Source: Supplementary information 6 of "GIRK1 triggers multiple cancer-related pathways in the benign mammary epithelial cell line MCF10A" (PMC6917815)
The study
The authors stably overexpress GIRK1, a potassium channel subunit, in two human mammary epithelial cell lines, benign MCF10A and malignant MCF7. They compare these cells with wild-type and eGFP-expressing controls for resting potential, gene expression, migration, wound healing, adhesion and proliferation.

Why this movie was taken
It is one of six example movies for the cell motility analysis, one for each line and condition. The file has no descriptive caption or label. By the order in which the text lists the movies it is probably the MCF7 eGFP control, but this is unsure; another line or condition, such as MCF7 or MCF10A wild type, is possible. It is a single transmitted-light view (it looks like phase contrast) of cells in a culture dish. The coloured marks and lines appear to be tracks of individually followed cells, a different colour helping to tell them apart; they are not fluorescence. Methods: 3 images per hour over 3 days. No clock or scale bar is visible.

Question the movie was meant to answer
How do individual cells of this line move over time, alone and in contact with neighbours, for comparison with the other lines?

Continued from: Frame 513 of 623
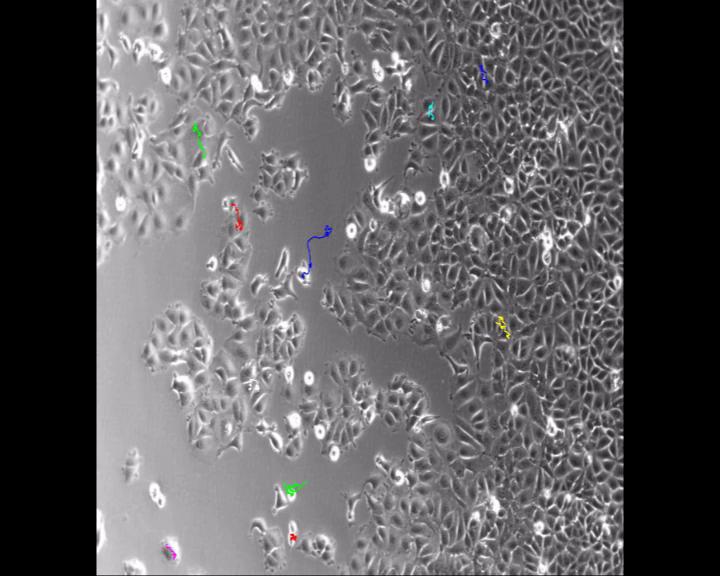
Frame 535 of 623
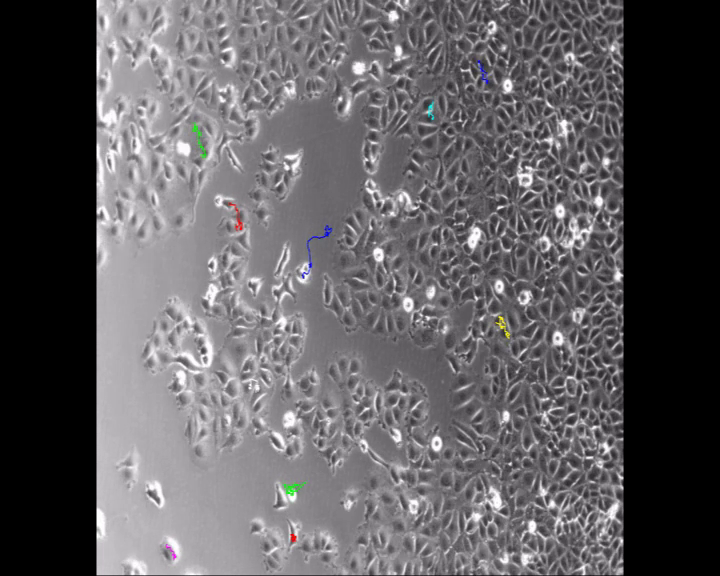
The largest sheet gains another well-supported division: a broad, flat interior cell rounds up, brightens, then becomes a close doublet, as expected when the cortex contracts for mitosis and cytokinesis follows. Most of the round cells along its gap edge and below the lower-middle cluster also give way to flat cells, probably daughters regaining adhesion. The swirled body at that edge, at the site of the earlier ring, stays bright throughout, so vacuolation, engulfment or death fits it better. At the upper-left island's rim the tracked cell also rounds and flattens again, possibly dividing.

Free edges both join and tear. The column under the upper-middle cluster extends until it almost meets the sheet, nearly enclosing bare dish, and a rod-like cell stretches between the lower-middle cluster and the island below. By contrast, a hole opens in the lower-left island, lined by curved cells, probably because traction pulls junctions apart.

The untracked lower-left cell becomes a bright two-lobed body, then settles into one tapered outline; its daughters may have stayed attached, but none is clear. Of the two bodies from the lowest tracked cell, the upper lengthens into a spindle while the lower spreads beneath it, and neither travels. The departed sister remains round and nearly still.

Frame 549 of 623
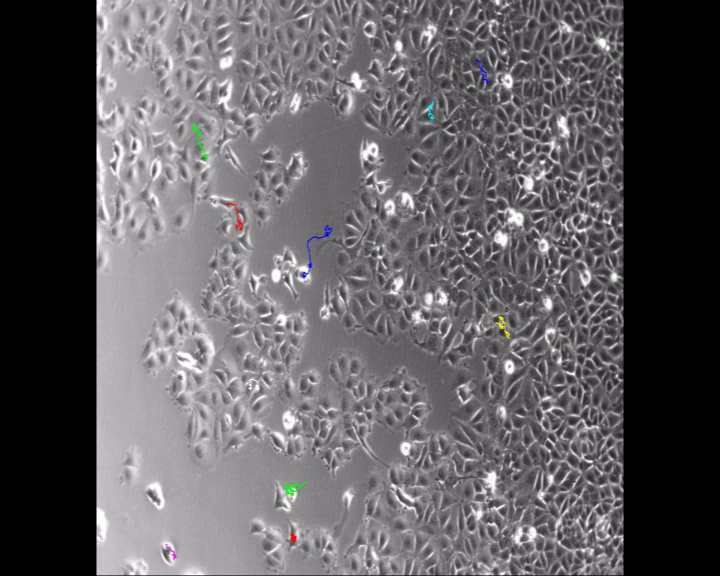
Division is adding cells within the largest sheet with little travel. Above the right-hand tracked cell, a round cell elongates, becomes two small neighbouring cells, then blends into the sheet, the clearest round-to-daughters sequence in this interval. Another round cell near the gap edge becomes an end-to-end doublet that later dims, probably as its daughters regain adhesion. Cells beside the tracked cell also round, and one respreads, while its own track stays compact.

The swirled body at the gap edge neither divides nor disperses: it keeps its oval outline and bright, curved inner part while the bright cells around it flatten. That persistence argues against mitosis and suits a cell held inside another, a vacuolated cell or a dying one.

Free edges remain unstable. The column under the upper-middle cluster pulls away from it and contracts into bright cells, reopening the bare pocket, probably because tension exceeded adhesion. The lower-left island's hole instead partly fills as its curved border cells change shape. Near the departed sister, which stays round, a rod-like neighbour retracts and rounds, whereas a compact cell above the lowest cluster stretches into a long-tailed spindle.

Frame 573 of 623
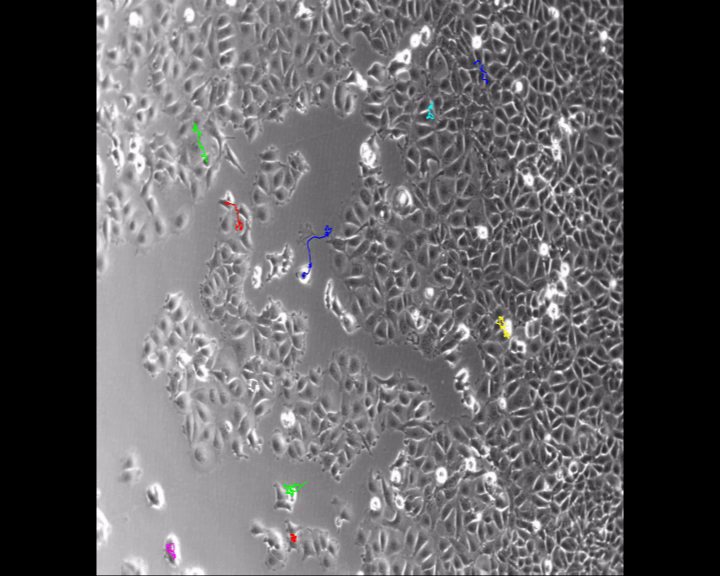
Tension at the free edge is now tearing the largest sheet open below the right-hand tracked cell. Edge spindles bend into a thin arch over a growing bay of bare dish; the arch then disappears and a bright, contracted cell is left at the rim. Actomyosin pull has probably exceeded adhesion there. Across this bay, an edge cell rounds, forms a close doublet and respreads, suggesting division, but bright, poorly spread cells later line that border. New cells therefore need not hold the margin.

Division is better supported in the notch beneath the lower-middle cluster, where a round cell elongates into a doublet, then gives way to flat cells. The cell at the right-hand track rounds late, possibly entering mitosis, while others brighten beside it.

Elsewhere, the lower-left island fills its hole, but rod-like cells pull off the sheet near the still-round departed sister. The long-tailed spindle above the lowest cluster shortens into a small star without travelling far, and the lowest-left tracked cell shuffles locally, folding its track.

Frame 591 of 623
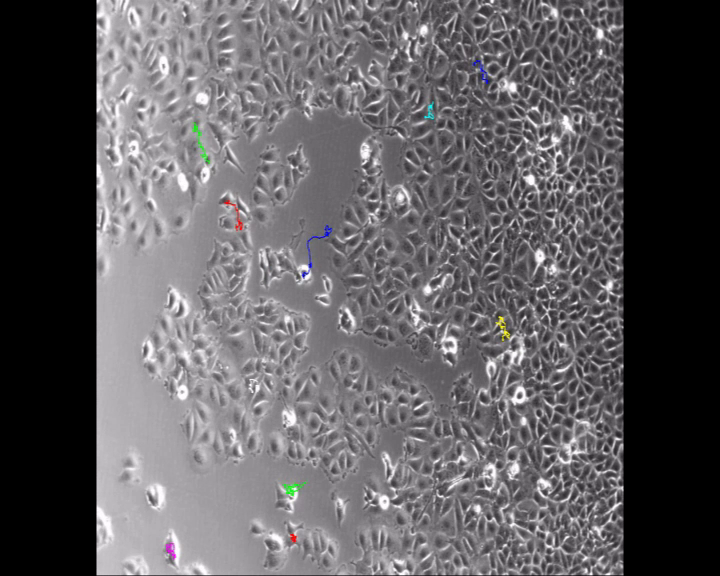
Spreading is regaining ground where the sheet had torn. The bright cells lining the bay below the right-hand tracked cell first gather into one round body, then flatten with ruffled edges over bare dish, partly refilling it. Adhesion and lamellipodial spreading have probably overtaken contraction, so that tear was more temporary than I implied. The contracted column under the upper-middle cluster also flattens, re-forming its link to the sheet.

The cell at the right-hand track dims early and its bright neighbours mostly merge into the sheet, as after mitosis, though no sister can be assigned. At the bay's upper rim, a curved cell closes into a bright ring, suggesting vacuolation or engulfment.

The departed sister stays round, but the cluster beside it spreads out until it touches it: contact again comes to the slow cell. Nearby, the rod-like pair thins and snaps apart; one part becomes two small bodies, possibly daughters, and the other rounds at the sheet edge. Late on, two cells round near the tracked cell at the upper-left island's rim.

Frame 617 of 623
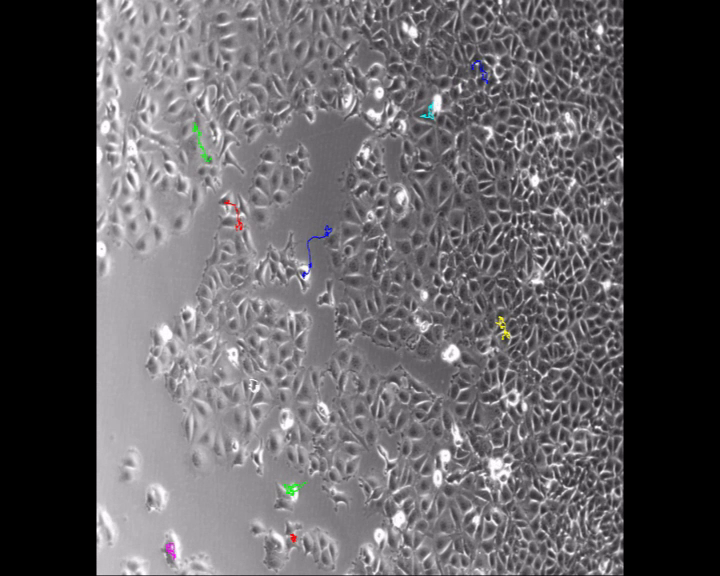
Spreading and division are closing the remaining bays, while individual cells go almost nowhere. Below the right-hand tracked cell, wedge-shaped cells fan out over the torn region and shrink the bay from its inner end, supporting my view that the tear was temporary. The round cell at the sheet edge also flattens into that margin, so its adhesion recovered. At the bay's upper rim, however, the bright ring fills into a compact mass and never respreads, fitting engulfment or death better than mitosis.

Many interior cells round midway, then most disappear among flat neighbours, as in mitosis. A later bright clump and two doublet-like pairs low in the sheet have no known fate. The smaller upper tracked cell shifts sideways, then a bright, elongated body appears beside its track, possibly dividing, as several cells round in the link to the column nearby.

The departed sister stays compact despite contact, so touching neighbours has not restored its spreading. The two small bodies beside it become one branched shape, weakening my daughter reading.

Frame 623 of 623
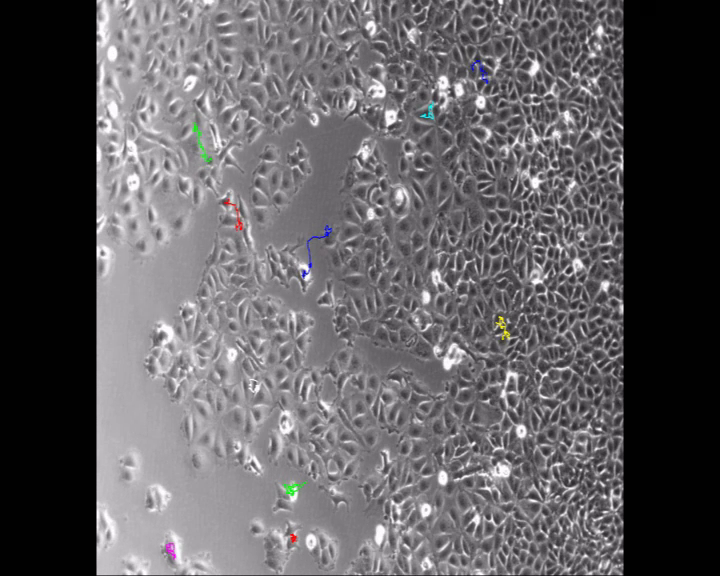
The sheet ends the movie still adding or reshaping cells rather than sending them travelling. The bright body beside the smaller upper tracked cell disappears early among flat cells, with no sister assignable. Several cells then round just above it, and one rounds in the small cluster beside the lowest tracked cell, probably entering mitosis; their outcomes fall beyond the movie. Low in the sheet, one of the doublet-like pairs partly clears and the bright clump shrinks, as some cells respread or detach.

At the bay's upper rim, the compact mass becomes lobed. Blebbing during death, late division or a neighbour rounding against it could explain this, so my preference for engulfment or death is less secure. The departed sister remains compact and still.

Overall, these cells mostly explore locally and meet through spreading, probable proliferation and island fusion; persistent travel is rare, and contact is reversible. Whether GIRK1 changes this needs the other movies.

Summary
These mammary epithelial cells fill the dish mainly by spreading, dividing and fusing islands, with little long-range crawling. The file holds each image for three or four frames, so it contains about 175 images. At the stated three per hour they span about 58 h, and the times below use that rate; if they instead cover 72 h, the images are about 25 min apart.

Single cells and small islands (frame 1) keep reworking their edges, probably by actin protrusion and myosin retraction, usually without a lasting front. Two tracked lone cells round and yield daughters in place by frame 123 (~11 h), and at least five of the nine tracked lineages divide during the movie. By frame 263 (~24 h) islands have merged widely, and the largest sheet reaches two tracked cells that barely move. One mid-field sister breaks away by frame 373 (~35 h), stretches on a long tether at 437 (~41 h), loses it when the strand snaps at 451 (~42 h), then rounds and stalls by 473 (~44 h).

Free edges tear, notably by frame 573 (~53 h), then respread by 617 (~58 h). By the end the denser side is a tightly packed sheet of small cells, while the sparser side keeps bare dish. Cadherin adhesion, integrin grip and contractility probably set this balance, but none is labelled.

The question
The movie answers it partly. Alone, most tracked cells explore locally: apart from the departed sister, whose track ends up spanning nearly three cell lengths, each whole track spans less than half to about two cell lengths, and an early directional run doubles back (frames 59–123). Some untracked cells travel several cell lengths (217).

In contact, cells still change shape, rearrange and detach, so contact neither freezes nor permanently captures them. After frame 263 the three tracks low in the sparse field hardly lengthen, whereas those in or beside growing islands extend by about half to just over one cell length. That is probably slow drift with the island as much as active crawling, so the effect of contact on speed is unresolved. Tracks also pass through divisions, which mixes cell shape change and choice of daughter with movement. In an earlier MCF-7 study, two GIRK1 splice variants raised single-cell velocity over wild type and a fluorescent control [PMC4983040]; nine tracks, no scale and an unidentified line prevent any GIRK1 conclusion here, so matched movies are needed.

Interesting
1. Sister cells diverge: one mid-field daughter stays flat while the other leaves, stretches, leaves a body behind in the lower-left island when its tether breaks, and then remains poorly spread (317–623). Unequal adhesion or contractility could explain this, and the tether could mark a late, unfinished division. The divergence is clear, but it is one pair and the cause is a guess. Track many sister pairs with paxillin, myosin and nuclear reporters.

2. A long-lived ring-shaped body: a bright clump at the left margin of the largest island becomes a ring by 391, surrounds a bright inner body (405–423), then persists in the same place as an oval with a bright cap or core to the end, about 22 h in all. That is far too long for mitosis. Cell-in-cell engulfment (entosis), vacuolation or death are possible; MCF7 is described as entosis-competent, but when deprived of matrix [PMC12524069]. Persistence is clear, identity is not. Test with mixed two-label cultures, membrane and death markers, and ROCK inhibition.

3. Free edges contract, tear and heal: the column under the upper-middle cluster and the bay below the right-hand tracked cell both reopen, then refill (541–617). Tension may repeatedly exceed adhesion before spreading recovers. I am fairly confident of the cycles, less so of the mechanism. Test with traction-force microscopy, E-cadherin imaging and mild myosin inhibition.

